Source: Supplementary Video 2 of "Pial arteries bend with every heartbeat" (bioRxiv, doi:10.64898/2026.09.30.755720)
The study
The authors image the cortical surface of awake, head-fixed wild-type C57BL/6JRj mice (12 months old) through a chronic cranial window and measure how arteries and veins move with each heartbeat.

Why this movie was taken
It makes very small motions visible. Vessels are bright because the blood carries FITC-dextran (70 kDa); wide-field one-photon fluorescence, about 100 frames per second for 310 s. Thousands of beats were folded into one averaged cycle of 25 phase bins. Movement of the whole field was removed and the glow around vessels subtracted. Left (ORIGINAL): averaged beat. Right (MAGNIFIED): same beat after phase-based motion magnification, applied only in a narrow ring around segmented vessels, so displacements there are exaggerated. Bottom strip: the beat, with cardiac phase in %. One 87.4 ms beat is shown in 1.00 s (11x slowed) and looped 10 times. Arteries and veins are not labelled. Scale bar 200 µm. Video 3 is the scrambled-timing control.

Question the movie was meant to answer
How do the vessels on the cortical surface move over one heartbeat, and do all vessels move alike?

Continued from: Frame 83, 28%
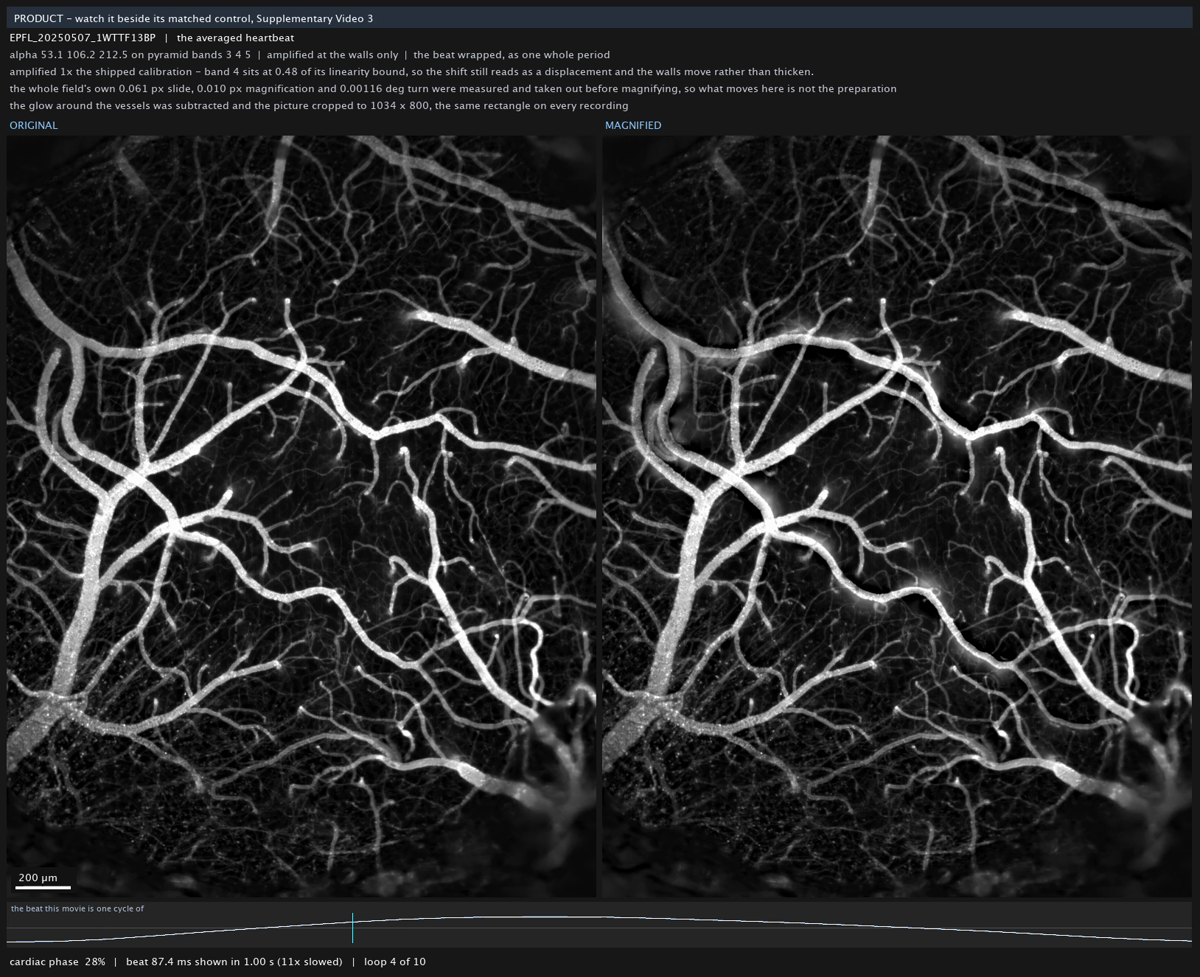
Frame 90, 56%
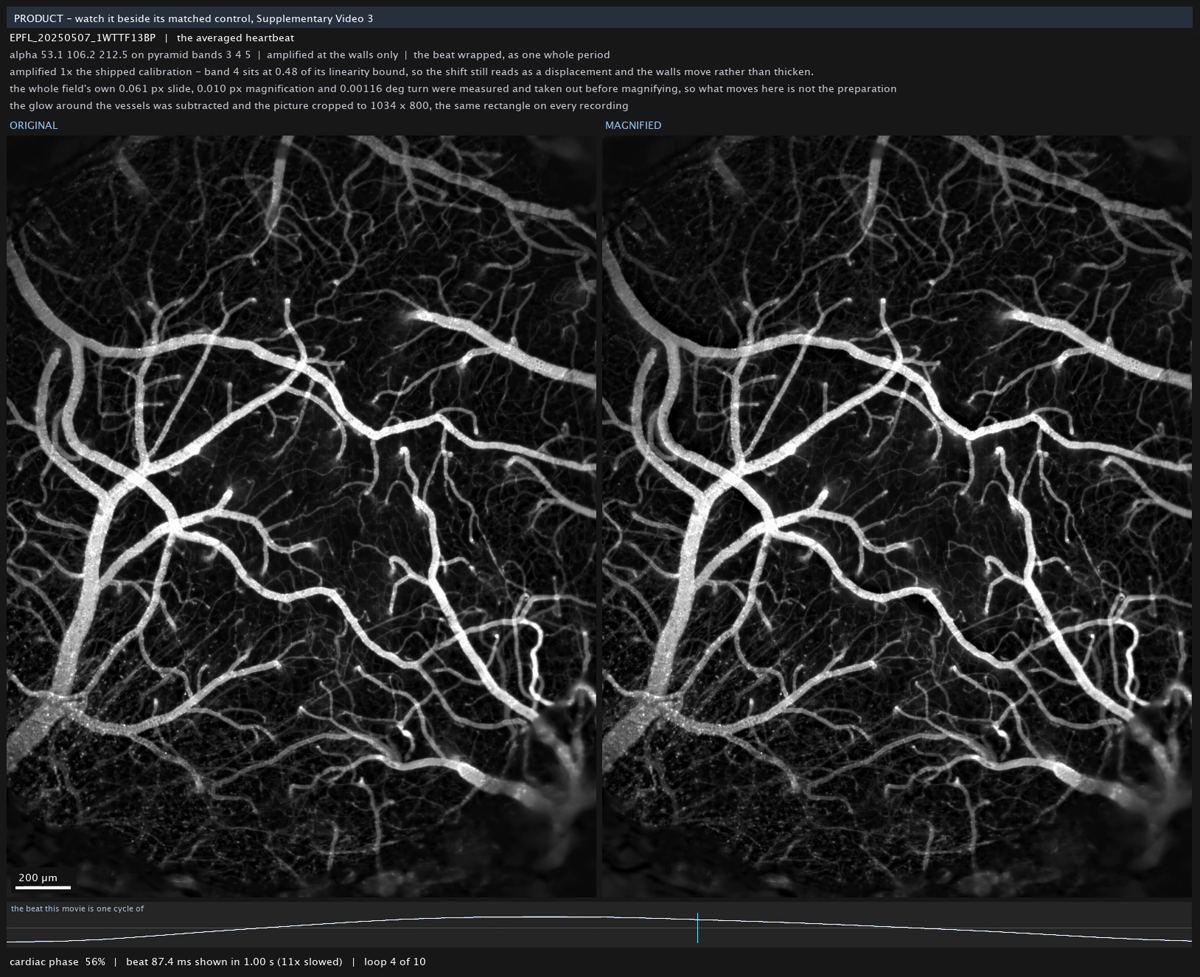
The winding vessels end their outward bow and relax toward their average position as their wall load probably eases. In the magnified panel their flanks stay strong through 36%, weaken by 44-48% and are faint by 56%, with a dark inner edge lingering at the broad parent and the paired bend. This is the same averaged beat, so it adds no repetition.

The broad vessel along the far upper edge also loses its faint halo over this interval. Its close timing with the central tree supports a second pulsating artery, probably fed by the same fast pressure wave, although its small signal leaves this tentative.

The bends are already recoiling when the beat trace peaks near 45%, about 10-15 ms after their outward extreme. If that trace reflects blood volume across the field, such a lag could arise as blood fills smaller vessels after the arteries are loaded, but its source is not stated. The converging trunk shows no delayed movement of its own.

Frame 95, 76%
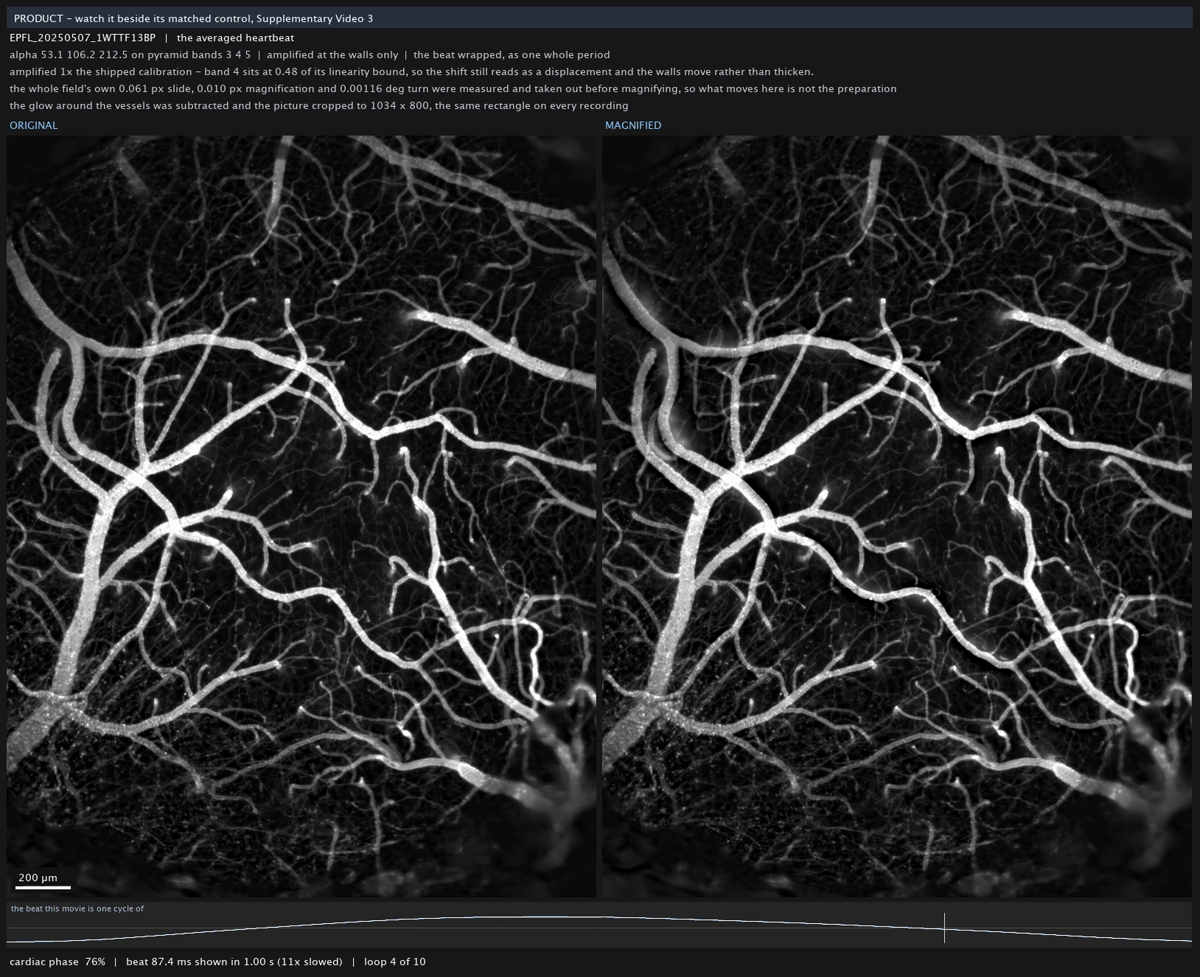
The winding vessels pass through their average position and go on recoiling, as expected if falling pressure unloads their elastic walls. Flanks along the two long vessels are almost absent at 60-64%, return faintly reversed by 68-72% and are clear at 76%. The broad parent and the paired bend switch from a dark to a bright inner flank, so they pull inward too. This is the same averaged beat, so it adds no repetition.

Lengthening and shortening of the wall is not the only possible driver. In any pressurised curved tube, the outer wall has more area than the inner, so pressure pushes the bend outward while axial wall tension pulls it back. That thrust would also fade during runoff and would likewise alternate with curvature, so this movie cannot separate the two. Blood momentum is a poor candidate: at typical pial flow of about a centimetre per second, its force is tiny beside the pulse pressure.

The converging trunk stays quiet.

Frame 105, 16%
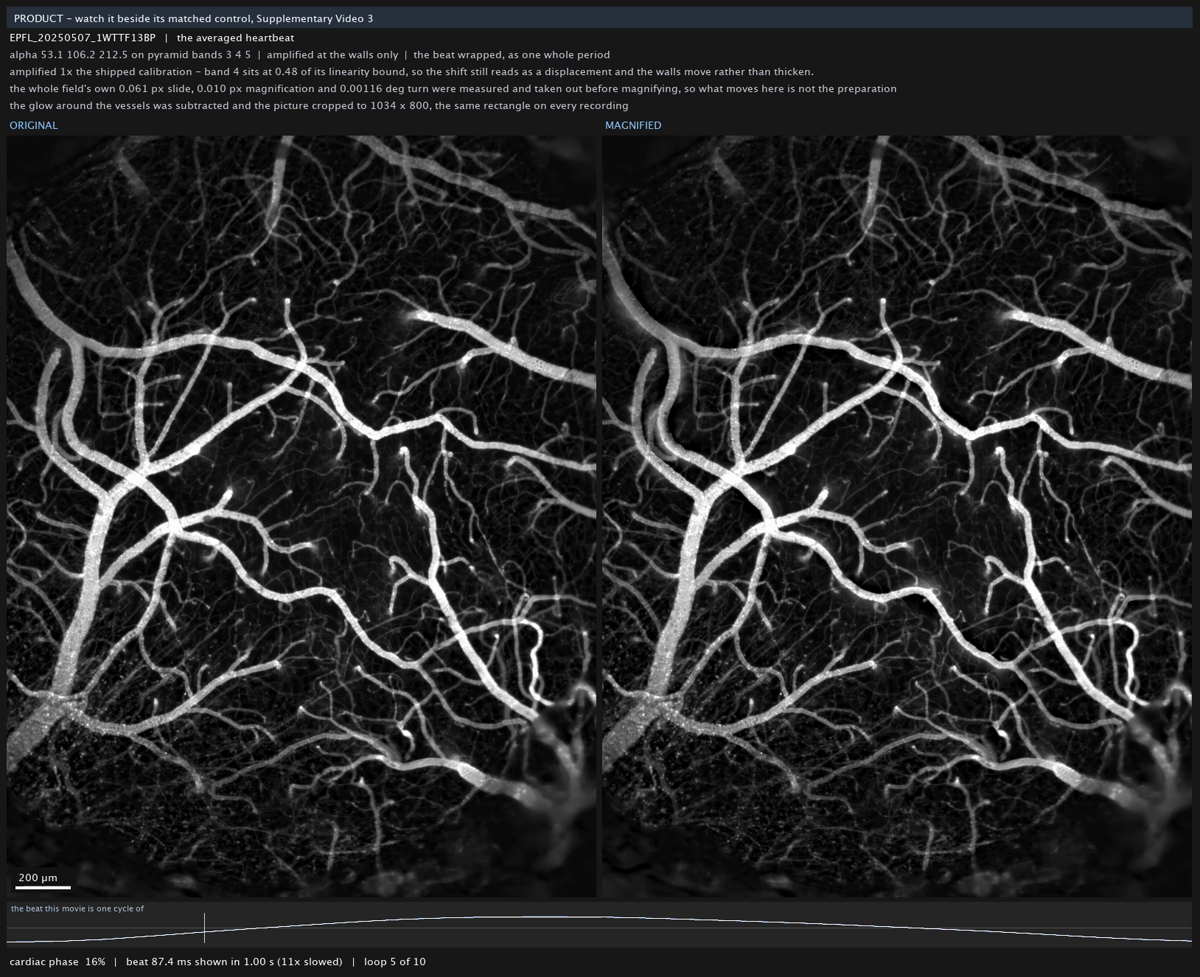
The winding vessels complete their recoil, probably as runoff lowers wall load, and are then driven outward again by the next pulse. Their inward flanks strengthen through 84-88%, are strongest near 96%, weaken by 4% and are faint by 8%. By 16% the broad parent, the paired bend and the lower long vessel again have dark inner flanks, so the switch from inward extreme to outward bow takes under 20 ms. The same averaged beat is replayed.

I overstated the case against a uniform tissue push: such motion was removed before magnification. By the scale bar, the removed slide of 0.061 pixel is roughly 0.16 µm, several times smaller than the 0.5-1.5 µm by which most bends swing. The brain may therefore carry arteries and veins together a little with each pulse, while the bends seen here are extra, larger and local.

The quiet converging trunk thus lacks visible motion of its own. The still cortex between vessels says little, because only narrow rings around the vessels were magnified.

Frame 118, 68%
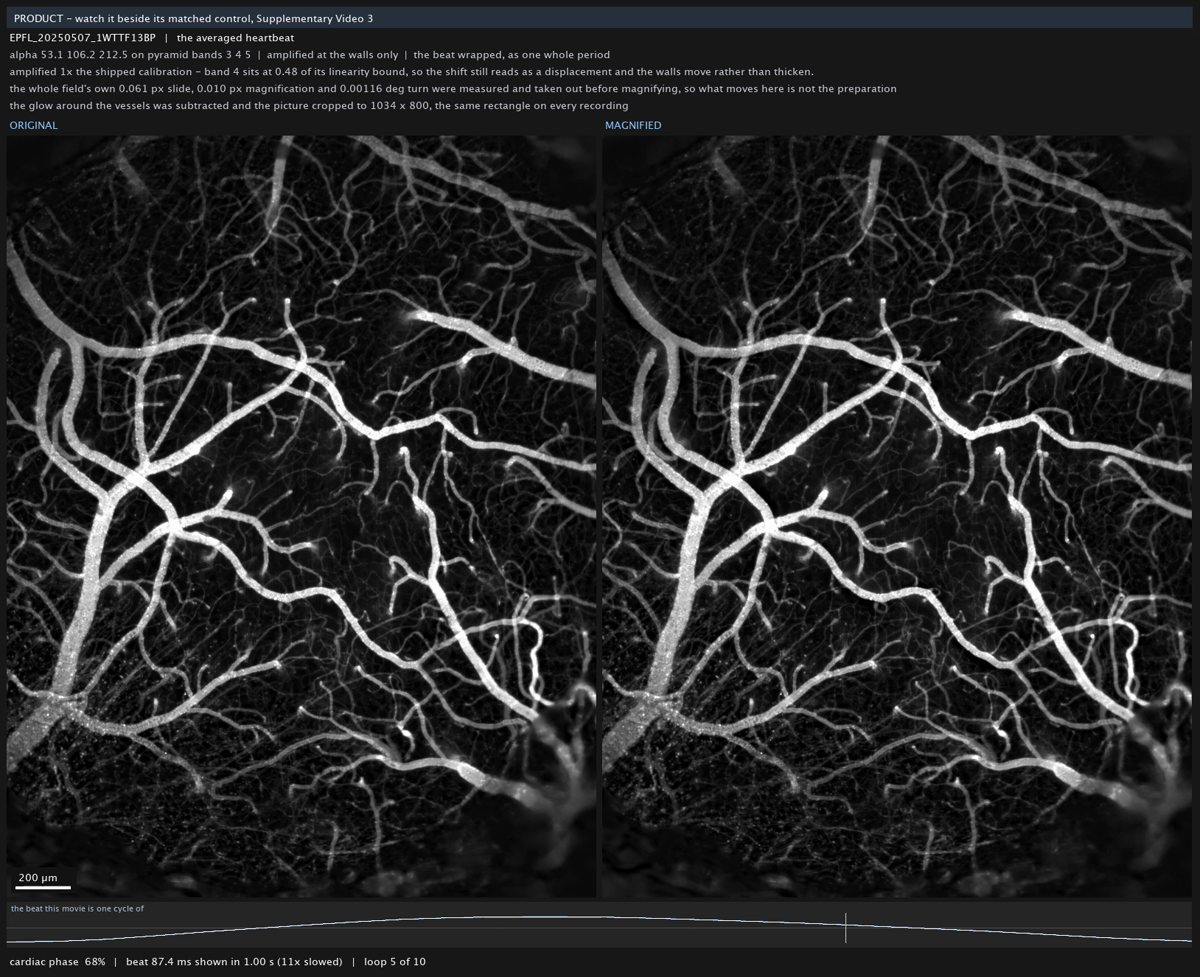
The winding vessels bow outward under the pulse and then relax, probably as wall load falls. Their outward flanks strengthen through 24-32%, persist at 40%, are faint by 52%, near neutral at 60% and slightly reversed at 68%. This is the same averaged beat, so it adds no repetition.

The vessels also widen, although the eye cannot see it. In the original panel the edges of the moving tree separate by about 0.2-0.4 µm, roughly 1% of a 25-47 µm blood column, and are widest around 28-40%, in step with the outward bow. Widening moves each edge only 0.1-0.2 µm, so sideways motion dominates at the bends, and magnification on coarse bands probably favours it further. A shared rhythm of widening and bowing fits one pressure pulse loading the wall. Other work also finds that pial arteries widen quickly in systole and narrow slowly in diastole [PMC6242982].

The converging trunk and its tributary, shown the same way, neither sway nor widen with this rhythm, as expected for veins shielded from the arterial pulse.

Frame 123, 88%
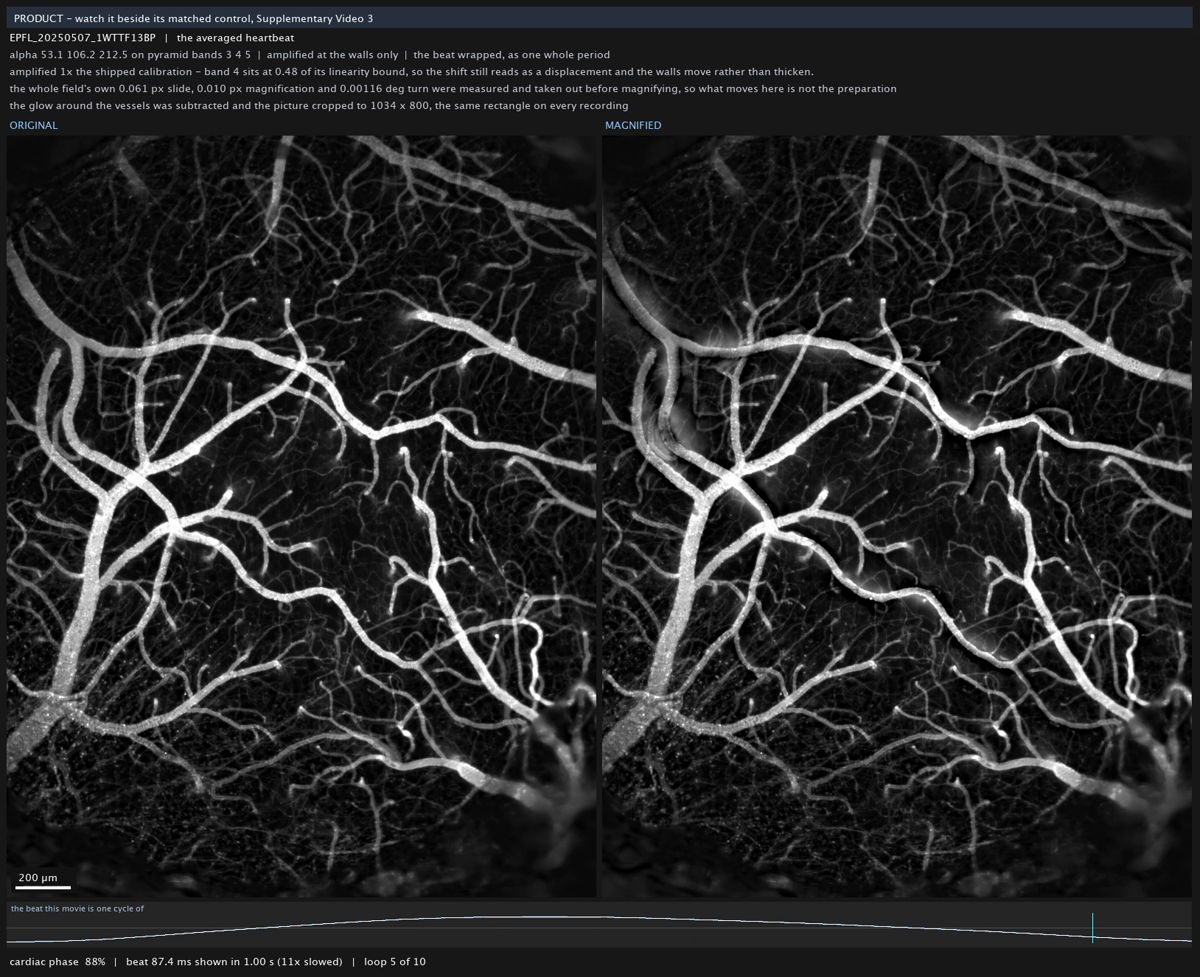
The winding vessels are in the late part of their recoil, their bends flattening as wall load probably falls. In the magnified panel their inward flanks are faint at 68-72%, clear by 76%, strong by 80-84% and still present at 88%, with the outer side dark and the inner side bright at the parent, the paired bend and both long vessels. This is the same averaged beat, so it adds no repetition.

If these are arteries, flattening also shortens their path and so slightly reduces the blood they hold. Stretched arteries are known to return stored blood downstream between ejections, which smooths capillary flow. With excursions of only about a micrometre, though, the sway's share is probably tiny beside that of the diameter change, so it looks more like a by-product of pulsatile loading than a pump.

The broad vessel along the far upper edge is also displaced by 84-88%, with flanks opposite to those of its outward phase, which supports a second pulsating tree, while the converging trunk stays quiet.

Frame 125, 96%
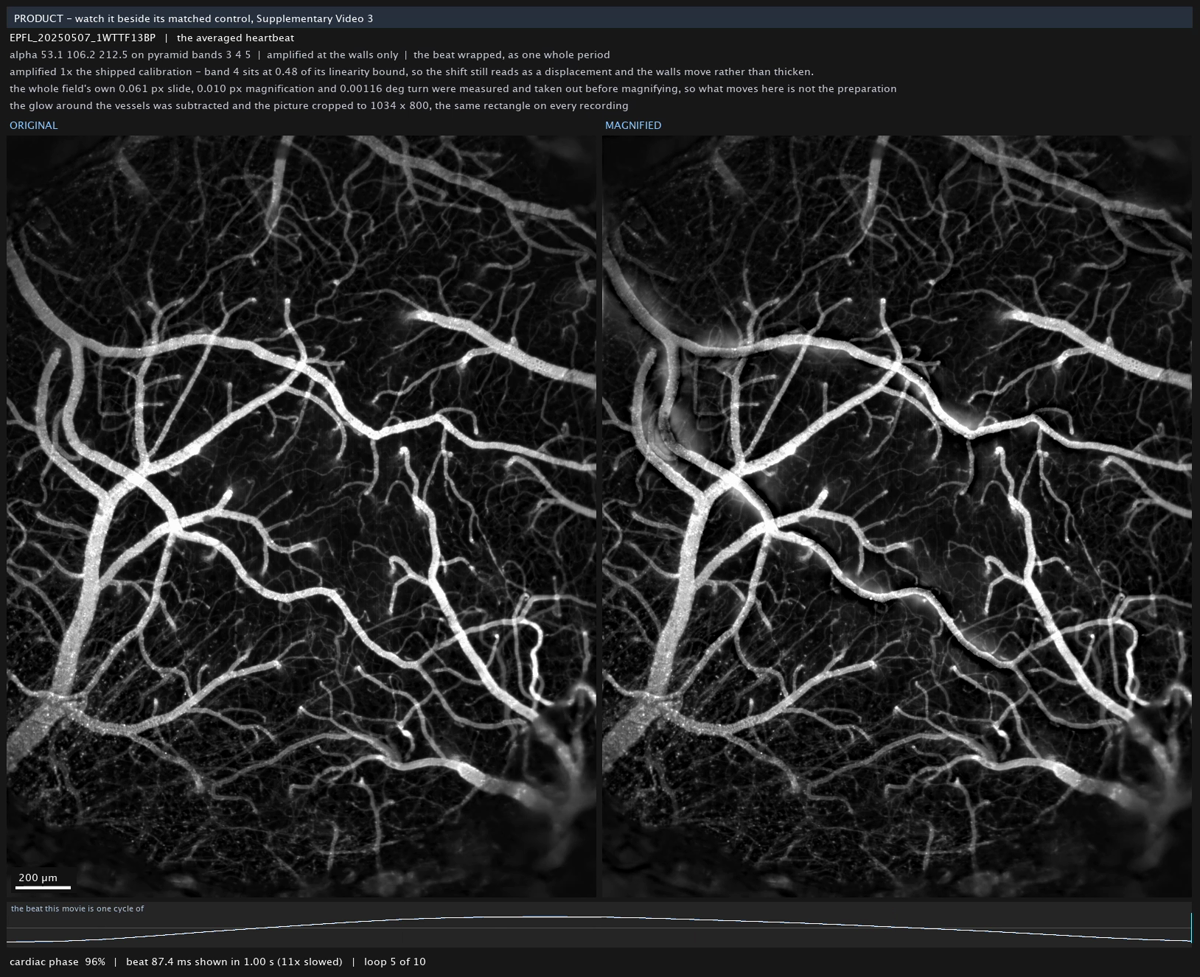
The winding vessels reach the inward end of their recoil, when wall load is probably lowest just before the next pulse. In the magnified panel their reversed flanks deepen only a little from 88% to 96%, most visibly along the stretch crossing the trunk's tributary, the lower long vessel's middle bends and the upper vessel's sharp bend. The converging trunk and its tributary stay quiet. This is the same averaged beat, so it adds no repetition.

The inward extreme falls close to the trough of the beat trace, whereas the outward extreme comes 10-15 ms before its peak. The delay I described at 56% is therefore not constant. A shared start with a later, rounder peak is what a compliant bed would give if it keeps filling after its feeding arteries are fully loaded. That would fit a trace reflecting blood volume, and restores some of my first reading that the trough lies near end-diastole, but the trace's source remains unstated.

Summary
The pial vessels carry dextran-filled plasma over the cortex, and one connected, winding vessel tree sways sideways with each 87.4 ms beat. Its bends cross their average position near 12%, bow outward to an extreme near 32% (28 ms), return to neutral at 60-66% (52-58 ms), and recoil inward to an extreme near 96% (84 ms). They then swing back within about 15 ms. The bow outward takes about 30 ms and the recoil nearly twice as long, resembling fast arterial loading and slower diastolic runoff. True excursions are roughly 0.5-1.5 µm at most bends, and the same vessels widen by about 1% in step. Probably the pulse lengthens elastic walls or pushes bends outward, and wall tension pulls them back; the movie cannot separate these. The parent leads the far bends by only about 2-4 ms, as a fast pressure wave would predict, although camera readout could contribute. A second tree at the far upper edge sways with similar timing. The broad converging trunk and its tributary stay quiet, as expected for veins. All ten loops replay one averaged beat, so they show no beat-to-beat repetition.

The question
The movie answers largely. Vessels do not all move alike: the winding tree sways at its bends, with flanks reversing between 28% and 96%, while the converging trunk stays quiet, and so does its tributary even where a moving vessel crosses it (96% and 0%). Near-neutral frames at 12% and 60% mark the midpoints. Sideways displacement dominates; the widening is real but too small to see. The original panel shows no motion by eye. In the scrambled-timing control (Video 3) the same vessels barely move, so the sway is tied to the heartbeat. That arteries move and veins do not is inferred from shape and behaviour, because vessels are unlabelled.

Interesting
1. Bends move outward, then inward, with sides alternating along each vessel and near-still points between. A gently curved stretch swings opposite to the strong bend just upstream, so the vessel flexes like a beam. I am fairly sure of the pattern, less of the cause. Test: relate displacement to measured curvature and diameter across many labelled arteries, while varying blood pressure.

2. Motion differs within the tree: the bend beside the paired vessels swings 2-3 µm and the parent over 1 µm, while the upper long vessel hardly moves where it straightens beyond its last sharp bends, though it still widens. Curvature, tethering, wall stiffness or calibre could be responsible. Confidence is moderate. Test: map unmagnified displacement against penetrating branches and wall elastin.

3. The strongest bend seems to push its close partner aside and flatten it slightly, and quiet vessels elsewhere narrow by at most 0.1 µm as the moving tree widens. Veins may give way to make room for the arterial pulse. Confidence is low, because leftover glow could mimic such small changes. Test: image labelled artery-vein pairs at high resolution across the beat, with CSF marked.

